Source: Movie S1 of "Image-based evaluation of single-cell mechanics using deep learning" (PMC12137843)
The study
The authors train neural networks to estimate the stiffness of single cells from phase-contrast images, and compare the estimates with atomic force microscopy and with deformability cytometry, in which cells in suspension are flowed through narrow constrictions.

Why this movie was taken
It shows the deformability cytometry measurement for human mesenchymal stem cells (MSCs). Cells were detached, resuspended in 0.01% Pluronic F-127 and driven by a syringe pump at 20 µl/min through a PDMS chip with constrictions 6.5 µm wide, on an inverted microscope with a 20X objective and a high-speed camera. The view is greyscale with no fluorescent marker: a single panel with eight parallel channels, each a chain of round chambers joined by narrow necks. The methods give 250 frames/s in a 128 × 256 pixel region, but this file is 480 × 480 pixels and only about 15 of its 251 frames are distinct, so its real timing is unknown. The passage, donor and treatment of these cells are not stated. No clock or scale bar.

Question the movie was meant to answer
How do individual MSCs move through the successive constrictions, and how long do they spend in the first one?

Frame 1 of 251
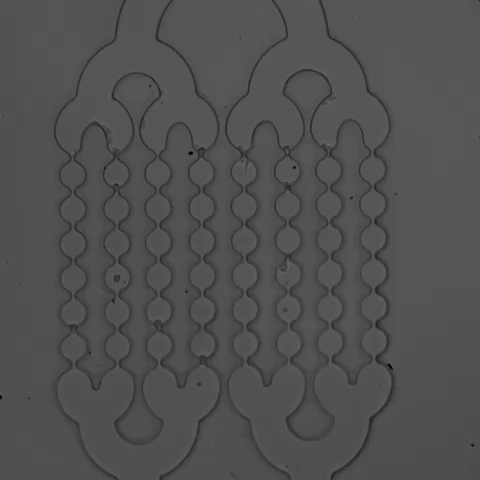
Detached mesenchymal stem cells are being pushed through gaps narrower than themselves, so passage depends on how each cell body yields. A suspended MSC is typically a rounded cell some 15-25 µm across; adipose MSCs averaged about 20 µm in one study [PMC9803822]. Its actomyosin cortex resists bending and stretching, its folded membrane supplies spare surface, and its nucleus, stiffened by lamins and chromatin, is usually the hardest part to fit through a 6.5 µm neck. Fluid pressure behind the cell drives it in. Each chamber then lets it relax before the next squeeze, so the first neck tests the cell before the others have strained it. Dwell time there should rise with stiffness and viscosity, but also with cell size, wall friction and the local pressure, which shifts as cells plug parallel channels.

The chip is already loaded. Cells or cell material sit at the first necks of the second, fourth, sixth and seventh channels, counting from the left. Others sit deeper: at the second necks of the second and sixth channels, at the fourth channel's last neck, and at the third channel's neck below chamber five, where a wide rear and narrow front suggest flow toward the outlet. One compact cell lies free in the second channel's fourth chamber. Strand-like material in the fifth channel's first chamber, and a bulb trailing from the sixth channel's fourth neck, are probably stuck cell remnants, which could slow later cells. One frame cannot separate cells in transit from cells that are stuck.

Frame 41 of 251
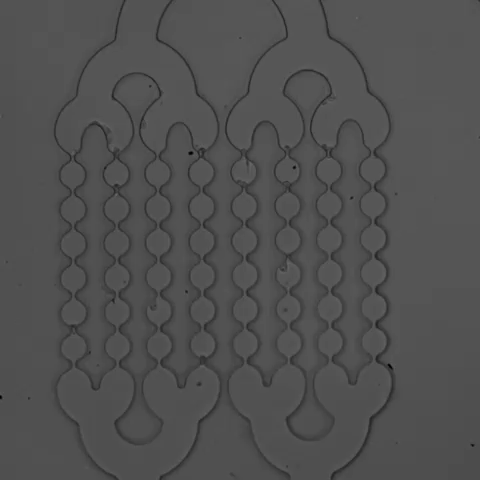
The cells now separate into those that yield quickly and those that lodge. The free second-channel cell and the third-channel cell wedged below chamber five both reach the outlet within two frames, the latter compact again as it leaves, so it was in transit. A later third-channel cell shows at the first neck for about two frames, crosses the next four necks in about five, then stops against the wall of chamber five, just past the neck. A stop in an open chamber cannot be resistance to squeezing; it probably sticks to the wall or sits in slow flow.

The sixth channel's first-neck cell holds for at least eleven frames, then lands at the second neck behind a body already lodged there, and both stay. Escaping the first constriction therefore does not ensure quick passage through the next, and here the obstacle is another cell as well as the neck.

In the fifth channel, material beside the strand reaches the second neck and stays, yet a small body and then a ragged clump run down the channel to the outlet in about six frames each, so the lodged material leaves a gap.

The fourth channel's first-neck cell, the strand and the bulb stay put, which supports adhesion or clogging. A long dwell there cannot be read as stiffness alone.

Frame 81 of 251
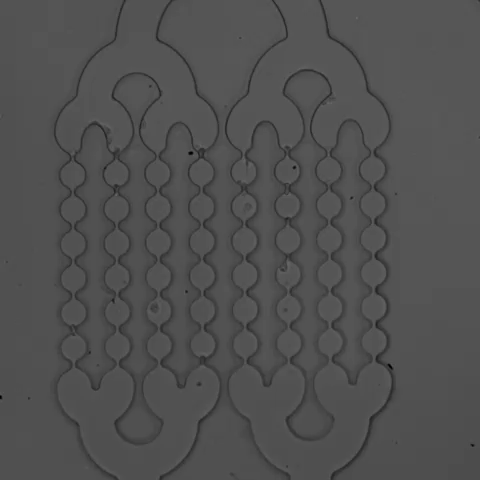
The seventh channel now gives the cleanest first-constriction release so far. A cell held at the entrance for at least 53 frames then yields, and two compact bodies appear together in chamber one, one by the wall and one near the second neck. They could be two cells or parts of one. One is past the fifth neck a frame later and in the outlet the frame after, so later necks cost it almost no time compared with the first. Either the entry step, which must strain the cortex and nucleus, was the hard one, or the entrance held it by adhesion or its awkward off-centre position.

In the sixth channel, the two bodies queued at the second neck part. The dark one ahead crosses chamber two in a frame and lodges at the third neck, while the one behind draws out into a pale, stretched plug that fills the second neck and stays. This is most simply the former first-neck cell, now strongly elongated.

In the fifth channel, material held at the first neck clears and joins that at the second, and a pale body then swells gradually into chamber two below it. This gradual extrusion looks like viscous yielding through a neck already narrowed by stuck material.

The third channel's fifth-chamber body looks rounder and remains, although a small body slips past it to the outlet. The fourth channel's first neck remains occupied, more consistent with clogging than slow deformation.

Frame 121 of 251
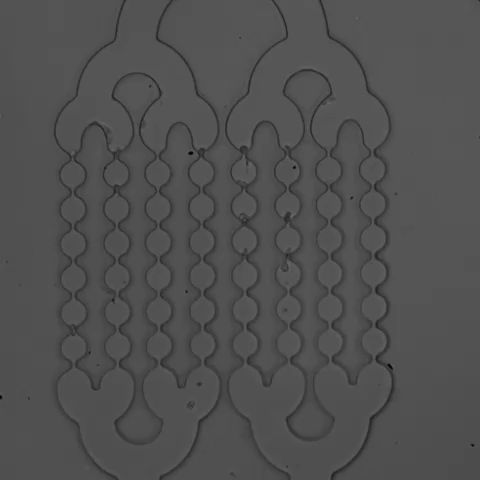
Suspended MSCs keep arriving, and the fifth channel now shows whole stays at a first constriction. A round cell comes down the inlet, seals the neck and holds for about twelve frames, sinking in before it lets go. A second round cell lands behind it two frames before that release, stretches into the neck as a pale plug, and holds for about twenty frames until a third, dark cell lands on it. The second then springs out compact and the third blocks the neck. Each arrival probably closes the leak around the cell ahead, or pushes it, so these stays depend on neighbours as well as stiffness. Downstream, the first cell lodges at the third neck, where the second catches up with it, and a smaller body sits at the fourth.

The open third channel is far faster: its fifth-chamber cell leaves early, then another cell goes from first neck to outlet in two frames.

In the sixth channel, the stretched cell finally leaves the second neck, recoils into a dark, compact body, and lodges at the third neck behind the body already there, narrowing slowly. A dark body then crosses chamber three and joins the material at the fourth neck.

The cell in the fourth channel's last neck, held for at least 97 frames, pops into the outlet. Smaller bodies cross this channel while its first neck stays occupied, so that neck leaks.

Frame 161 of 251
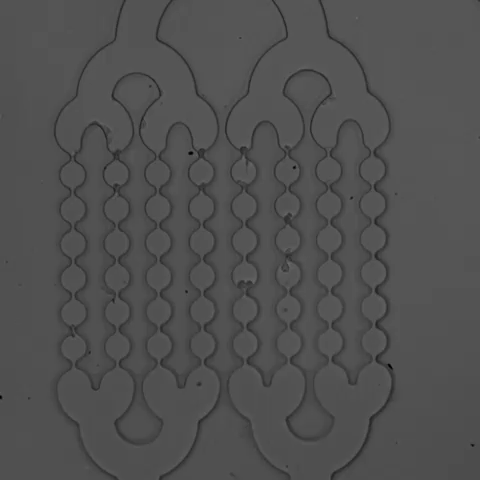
Two obstructions in the fifth channel give way almost together and re-form downstream. The first cell leaves the third neck as the second presses in behind it, and moves to the fourth as the small body there is displaced to the fifth. A few frames later both cells drop into chamber four within one frame of each other, darken and round up, then settle side by side across the fifth neck and stay. The two-lobed mass is therefore two cells that each crossed the first neck, now bracing against each other and the walls, so this hold-up need not reflect stiffness. Each step forward coincides with a follower's arrival, which fits pressure building behind a better-sealed neck.

In the third channel, two bodies pause for about seven frames in chamber five, the lower one drawing toward the sixth neck, before both clear. A small body runs through the first channel without stopping. The sixth channel's third-neck plug persists, with a teardrop-shaped bulb still tethered below the fourth neck, probably deformed cytoplasm or membrane held by material upstream.

In the fourth channel, a body emerges just below the occupied first neck and lodges at the second. No cell is seen arriving immediately before, so it may be part of the occupant, or a cell that had been waiting on it. The material in the second channel's first neck, there from the start, looks denser.

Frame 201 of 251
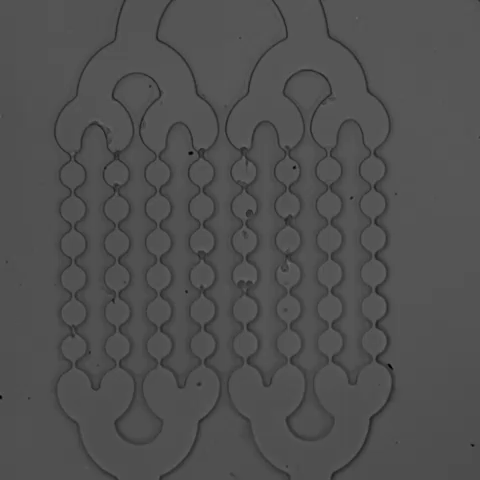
An occupied first neck turns out not to be a closed one. In the fourth channel, a round, undeformed cell drifts down the inlet, meets the occupant, and within two frames a compact body is in chamber one while the neck looks as full as before. Either the new cell squeezed past, or it pushed the occupant through and took its place. The body held at the second neck then lets go just as this cell arrives there. The follower stretches through the second and third necks in a few frames each and holds at the fourth, narrowing, while the smaller body ahead of it stops at the fifth. Two bodies are thus moving in series, the smaller leading.

The fifth channel repeats this. A round cell lands on its dark first-neck occupant, a compact body emerges in chamber one a frame later, and it has reached the bottom of chamber two by the end, with smaller material in chamber three. Below, the two-lobed mass still spans the fifth neck, yet small bodies appear beyond it and reach the outlet, so fluid and fragments leak past.

The seventh channel, unobstructed, passes a small body with no visible stop. The sixth channel's plug sits a little deeper in the third neck, which fits slow viscous yielding better than permanent adhesion, while the teardrop bulb stays tethered.

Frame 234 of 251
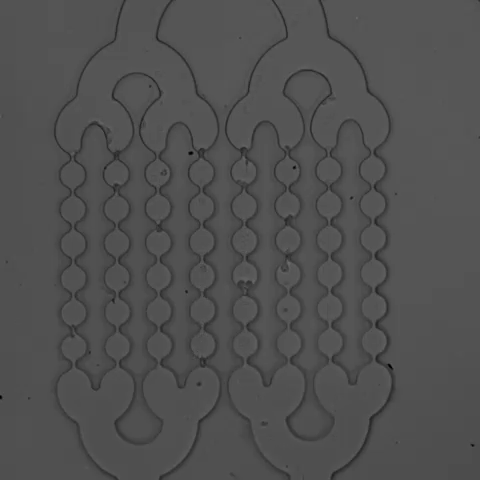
Confined MSCs are yielding slowly, then moving fast and rounding up as soon as they are free. In the fourth channel, the cell at the fourth neck narrows over about 32 frames and releases; one frame later it is already compact and round in chamber four. It stops again for five frames at the fifth neck, displacing the smaller body there to the sixth, then reaches the last neck. Its shape recovers within a single chamber, so the strain is largely elastic on this timescale, and each neck has to deform it anew. The long hold probably reflects the nucleus, or simply leakage past the cell reducing the push.

In the fifth channel, the rounded body from chamber two holds for about sixteen frames at the third neck and fifteen at the fourth. When it leaves, stretched material extends through the fifth neck beneath the two-lobed mass, so it is probably squeezing past. Smaller bodies had already appeared below the mass and washed out.

The third channel gives a full first-neck stay: a round cell drifts in, is caught at the neck for two frames, crosses chamber one, and holds five frames at the second neck before moving to the third. A smaller, lumpy follower passes the first neck without a visible stop.

The sixth channel's plug and tethered bulb hardly move, and the first-neck occupants of the second, fourth and fifth channels persist, so their dwell times are incomplete.

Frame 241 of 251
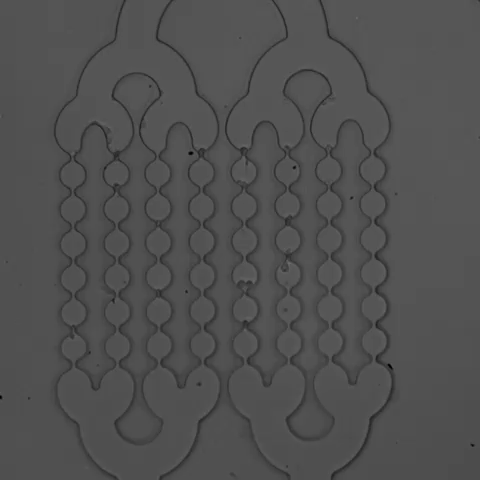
Two MSCs in the third channel now travel in series, pausing at necks and crossing the chambers between them within about a frame. The leader goes from the third neck to the fourth, holds two frames, then stays five at the fifth, more than twice its stay at the first. Necks of one design thus hold the same cell for different times, which points to how the cell and its nucleus happen to be oriented, to small differences between necks, or to changing pressure. The smaller follower crosses chamber two and lodges at the third neck. Both cells share one stream, so each probably takes up part of the pressure that would push the other.

In the fifth channel, a compact body appears in chamber five and wedges at the sixth neck while the two-lobed mass keeps its outline and size. This favours the cell from the fourth neck having squeezed past the mass within two frames, though it could have displaced one lobe and taken its place.

The fourth channel's cell leaves the last neck and is rounded in the outlet one frame later. Its cortical tension and elasticity again restored its shape quickly, so the strain was largely reversible.

The sixth channel's plug changes little and its bulb stays tethered. The first-neck occupants of the second, fourth and fifth channels do not release.

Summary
Detached MSCs are driven by fluid pressure through necks about half their own width. The cortex, cytoplasm and probably the nucleus resist, while the chambers allow recovery. Times are frame numbers because the real timing is unknown.

At frame 1, several necks are already occupied. The sixth channel's entrance cell joins a queue at its second neck at frame 12, stretches there until 89, then lodges at the third neck, where a plug narrows slowly to the end. The seventh channel's entrance cell yields at 54 and clears the later necks almost at once. Two cells enter the fifth channel at frames 90 and 100, move in series, and from 129 brace side by side across its fifth neck while smaller bodies, and probably one whole cell, pass beyond.

The fourth channel's cell holds at the fourth neck (193–224), is round again in the next chamber at 225, and reaches the outlet at 235. A third-channel cell is followed through all seven necks (225–245). Passage is therefore intermittent: cells hold, deform, round up and cross chambers within a frame or so, with neighbouring cells and debris altering the load.

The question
Largely answered in frames, not in seconds. First-neck stays range from about one frame to well over a hundred. Cells seen in the inlet and then released stayed about 1 frame (third channel, 93), 1 (second, 103), 2 (third, 225–226), 12 (fifth, 90–101) and 20 (fifth, 100–119, the first two frames spent queued). Incomplete stays are at least 11 frames (sixth), 53 (seventh) and 133 (fifth, from 119); the second and fourth channels' first necks are occupied throughout, though cells pass or replace the occupants. The first neck is not always the slowest: the third channel's cell stayed 2, 5, 2, 2, 5, 1 and 3 frames at successive necks. Without frame timing and local pressure, these stays cannot be converted to stiffness.

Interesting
1. The sixth channel's teardrop bulb stays tethered below the fourth neck from frame 1 to the end. It may be a membrane and cytoplasm extension, or a dead-cell remnant. Its persistence is clear, its identity uncertain. Membrane, F-actin, DNA and viability dyes would distinguish these.

2. The fifth channel's two-lobed mass is two tracked cells acting as a leaky plug. I am confident of the two cells and fairly confident that another squeezed past at 234–235, but it could have swapped places with a lobe. Nuclear labels in different colours and faster imaging would show who crosses; EDTA or DNase would test whether cadherins or sticky DNA hold the pair.

3. Held cells often release within about two frames of another cell landing behind them (fifth channel at 102, 120 and 122; fourth at 184 and 227). The follower may seal the leak and raise the pressure, or push directly. The timing is clear, the cause a guess. It is not a rule: the sixth channel's queues last tens of frames, and the fourth channel's fourth-neck cell lets go with nobody behind. Controlled cell spacing with a pressure sensor, plus lamin A/C knockdown and myosin inhibition, would separate pressure from cell mechanics.

